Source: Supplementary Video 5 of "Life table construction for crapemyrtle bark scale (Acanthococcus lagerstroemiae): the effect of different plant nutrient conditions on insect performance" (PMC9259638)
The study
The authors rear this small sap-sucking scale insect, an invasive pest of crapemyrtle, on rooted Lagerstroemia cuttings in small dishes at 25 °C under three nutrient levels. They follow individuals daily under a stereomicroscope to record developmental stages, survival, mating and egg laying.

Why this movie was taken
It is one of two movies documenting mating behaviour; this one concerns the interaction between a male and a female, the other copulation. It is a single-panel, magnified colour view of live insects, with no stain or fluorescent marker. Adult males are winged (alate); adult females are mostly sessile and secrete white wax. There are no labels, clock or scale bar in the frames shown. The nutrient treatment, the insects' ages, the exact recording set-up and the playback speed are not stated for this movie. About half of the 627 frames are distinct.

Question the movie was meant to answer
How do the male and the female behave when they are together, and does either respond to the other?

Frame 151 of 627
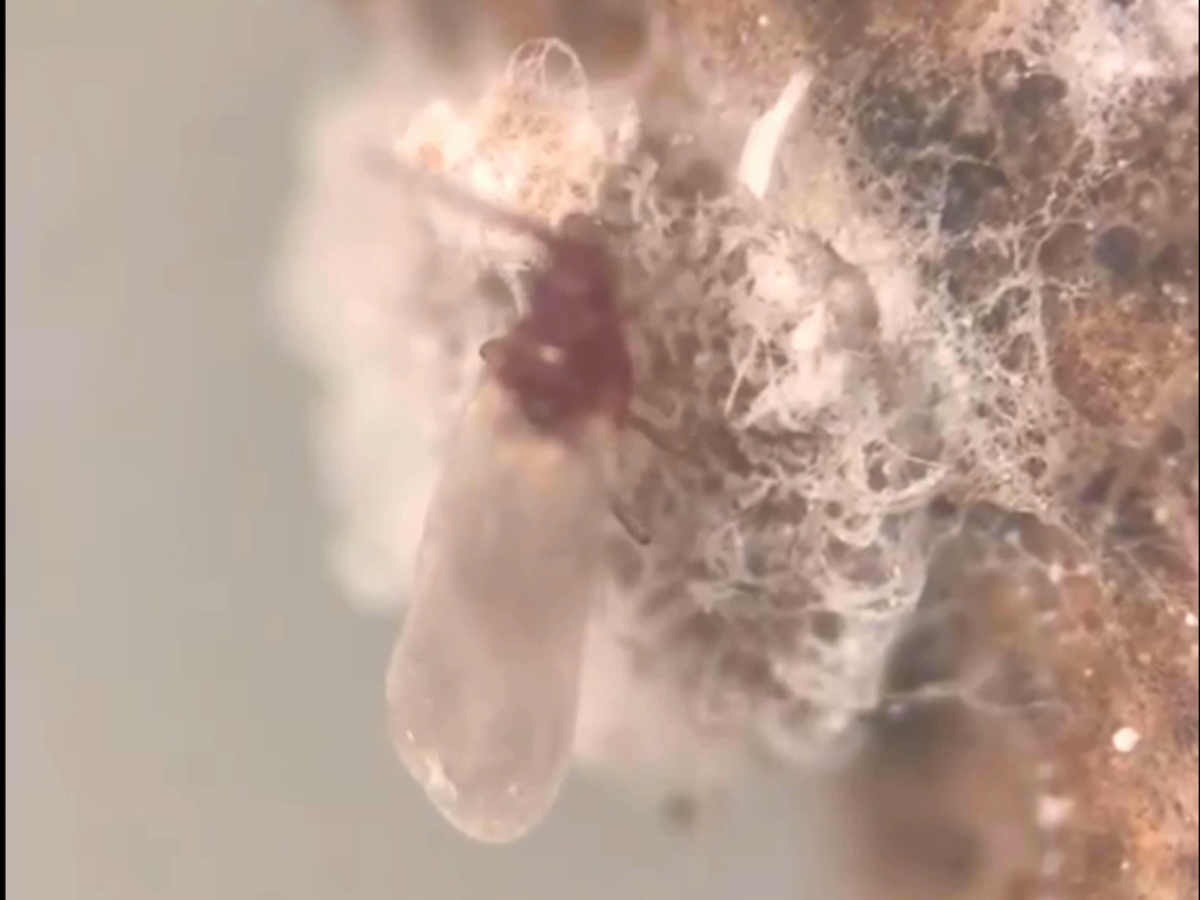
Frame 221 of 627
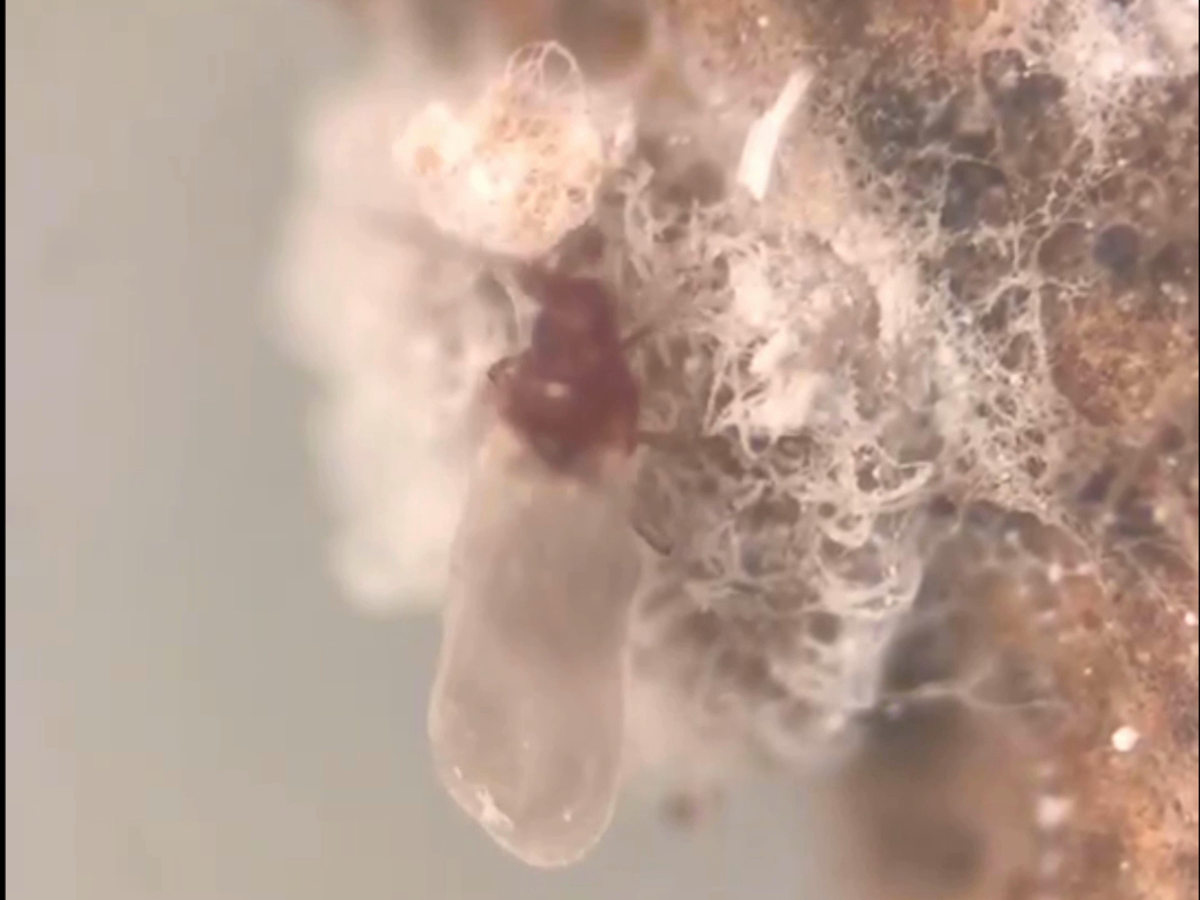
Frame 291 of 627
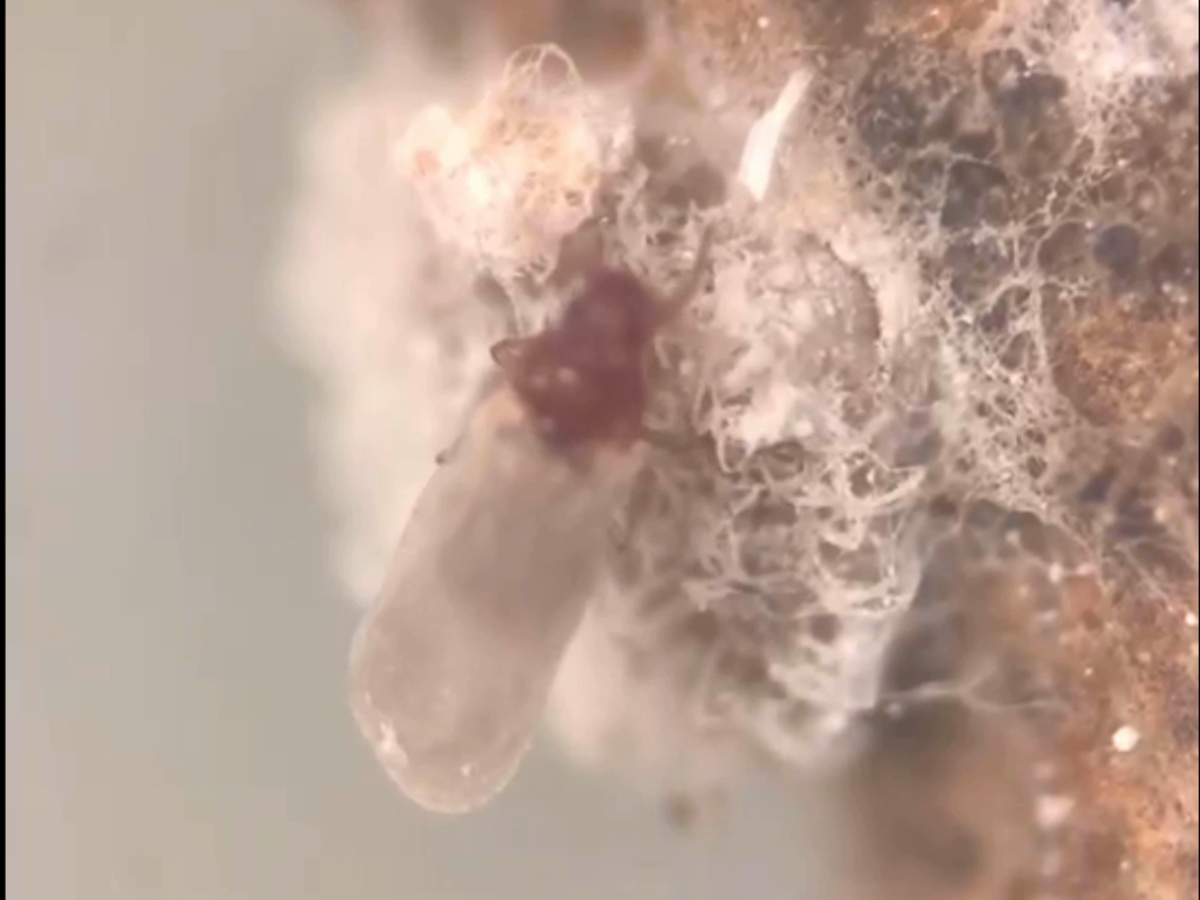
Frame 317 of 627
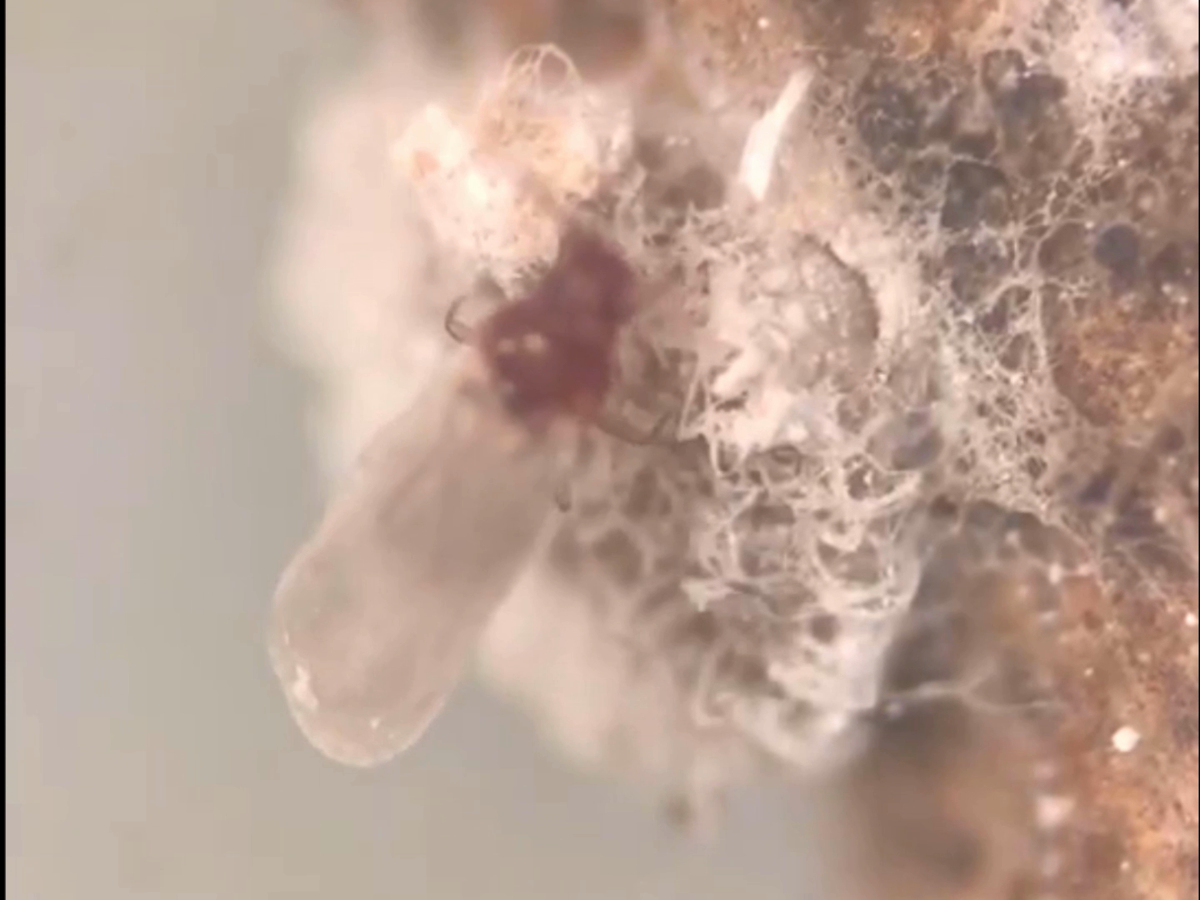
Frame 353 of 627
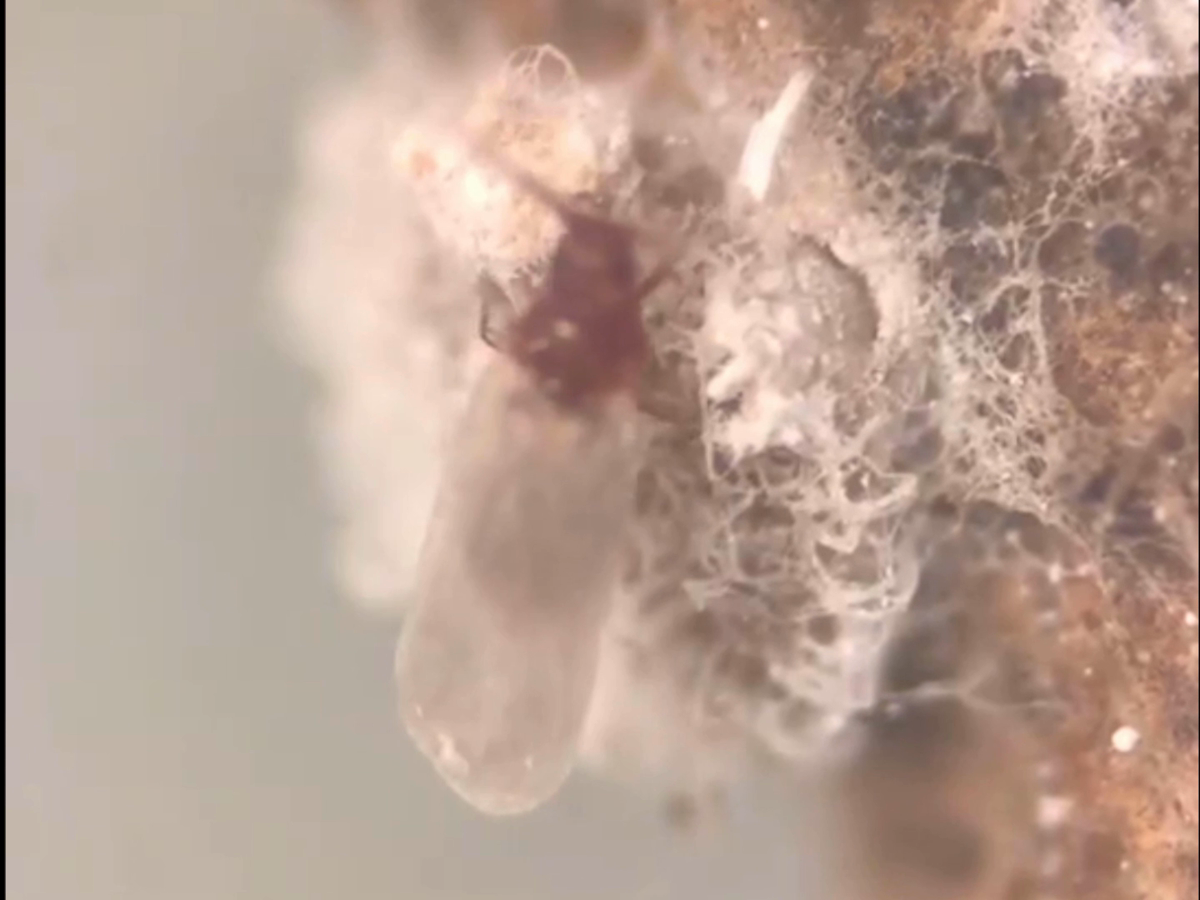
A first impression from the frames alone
Female slowly pushes a body end out through her felt while the male is on her, out of step with his movements. Seen: the patch slides outward from the bark, smoothly, over hundreds of frames, while the bark and the stiff wax rod stay put. It is fastest about 151-221, nearly stops after about 361 and is furthest out near 481. It continues through the male's pauses, pivots and reversals, and does not spring back when his bark-side leg lets go (about 353). Known: in a mealybug, a willing female raises her abdomen after antennal drumming (cited in the notes). Inference: this is active abdominal extension, and a mating response is the leading reading. Extension to void honeydew or shed wax, or irritation, would also fit. The background describes females only as mostly sessile.

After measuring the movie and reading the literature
Female scale insect lifts her rear for male
In one filmed pair, while a winged male walks about on her, a nearly immobile female scale insect slowly pushes one end of her body out through her wax cover and then partly draws it back, which the authors describe as the mating response this movie was made to show.

The test that matters most cannot be run: no movie here shows this female, or any adult female, without a male. So the cause of the movement is untested in the pixels.

The movement itself is clear, in one of one females. Against the bark, a white tuft travels 73 px outward between frames 121 and 481, while bark references stay within 1.6 px of each other. A waxy dome slides out from beneath a still rim. Lower felt shifts only 3-5 px while tuft and dome move 23-24 px (frames 261-361), so focus or viewpoint is not the cause. The first reader's timing is broadly right, with three changes: it begins before frame 121, the tuft leads and the dome joins later, and the end position is not held, since after 481 the dome draws back about 19 px and the tuft about 12 px. The early dome track is imprecise.

Out of step with the male? Up to a limit. Speeds show no coupling (|r| 0.28, p 0.43), and the same test detects an injected coupling of 10% of his speed but misses 5%. The tuft does not spring back near frame 353, but a clear release of the leg is not confirmed; it still lies at or near the tuft at 365 and 381. Against the reading, the late draw-back runs with the male's walk away (position r 0.87, two slow trends), and tuft and felt speeds covary. Active pushing outward remains the best reading; the draw-back could be partly due to him.

Nor is body raising special to mating: nymphs do it in two of three male-free movies, while moulting or withdrawing their stylets. In the one other mating movie the female's rear is off the bark during copulation and near it afterwards, by eye.

The paper supplies the meaning. For this movie it says that, upon stimulation, the female lifts and retracts the rear of her abdomen to accept copulation; the supplement titles it as her reaction to the male, and Fig. 1 shows a raised rear. Figs 2-4 are life-table plots. A consenting mealybug likewise raises her abdomen after antennal drumming.

So the observation is confirmed, and the mating-response reading rests on the authors' statement, not on a control. It is what the movie was made to show. Only the time course in one female is unreported.

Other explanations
Lifting for another reason (stylet movement, honeydew, wax shedding): about 12%. For: 2 of 3 male-free movies show nymphs raising the body. Against: those are moulting or leaving nymphs; no droplet in the frames viewed; the authors say it follows stimulation.
Irritation or avoidance: about 5%; cannot be separated from acceptance, since no copulation is seen in the frames viewed.
Passive pull or load by the male: about 8% for the outward movement, about 25% for the draw-back. For: leg near or on the tuft threads in several frames from about 191 to 381; felt and tuft speeds covary; draw-back parallels his walk. Against: no thorax coupling at or above 10% of speed; no spring-back near 353. Leg-tip motion itself was not tracked.
Drift, focus or parallax: under 2% after frame 121 (lower felt moves 3-5 px while tuft and dome move 23-24 px over 261-361); it contaminates 1-113.
Shares overlap and need not sum to 100%.

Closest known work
PMC9259638 (source, opened): same species, same movie, same behaviour; lacks the time course and any comparison with the male's movement. This is the nearest.
PMC6780847 (opened): in the mealybug Pseudococcus calceolariae the male drums with his antennae and the consenting female raises her abdomen, citing Silva et al.; same kind of response, different family.
PMC3700894 (opened) and PMC5198226 (opened): mealybug remating and a review of this species; no abdomen raising in the passages found.
Left as new: only the time course in one female.

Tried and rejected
Drift and parallax: rejected after frame 121. Thorax-coupled pulling: not found, with a positive control giving the detection limit. Correlations at lags of 15-20 kept frames (up to |r| 0.51 and 0.55) and trend-with-trend position correlations are reported but not taken as evidence either way. Dome track before 291 discarded. One-way push rejected: partial return after 481. Clear leg release at 353: not confirmed. Specificity to mating: not shown, 2 of 3 male-free movies show body raising.

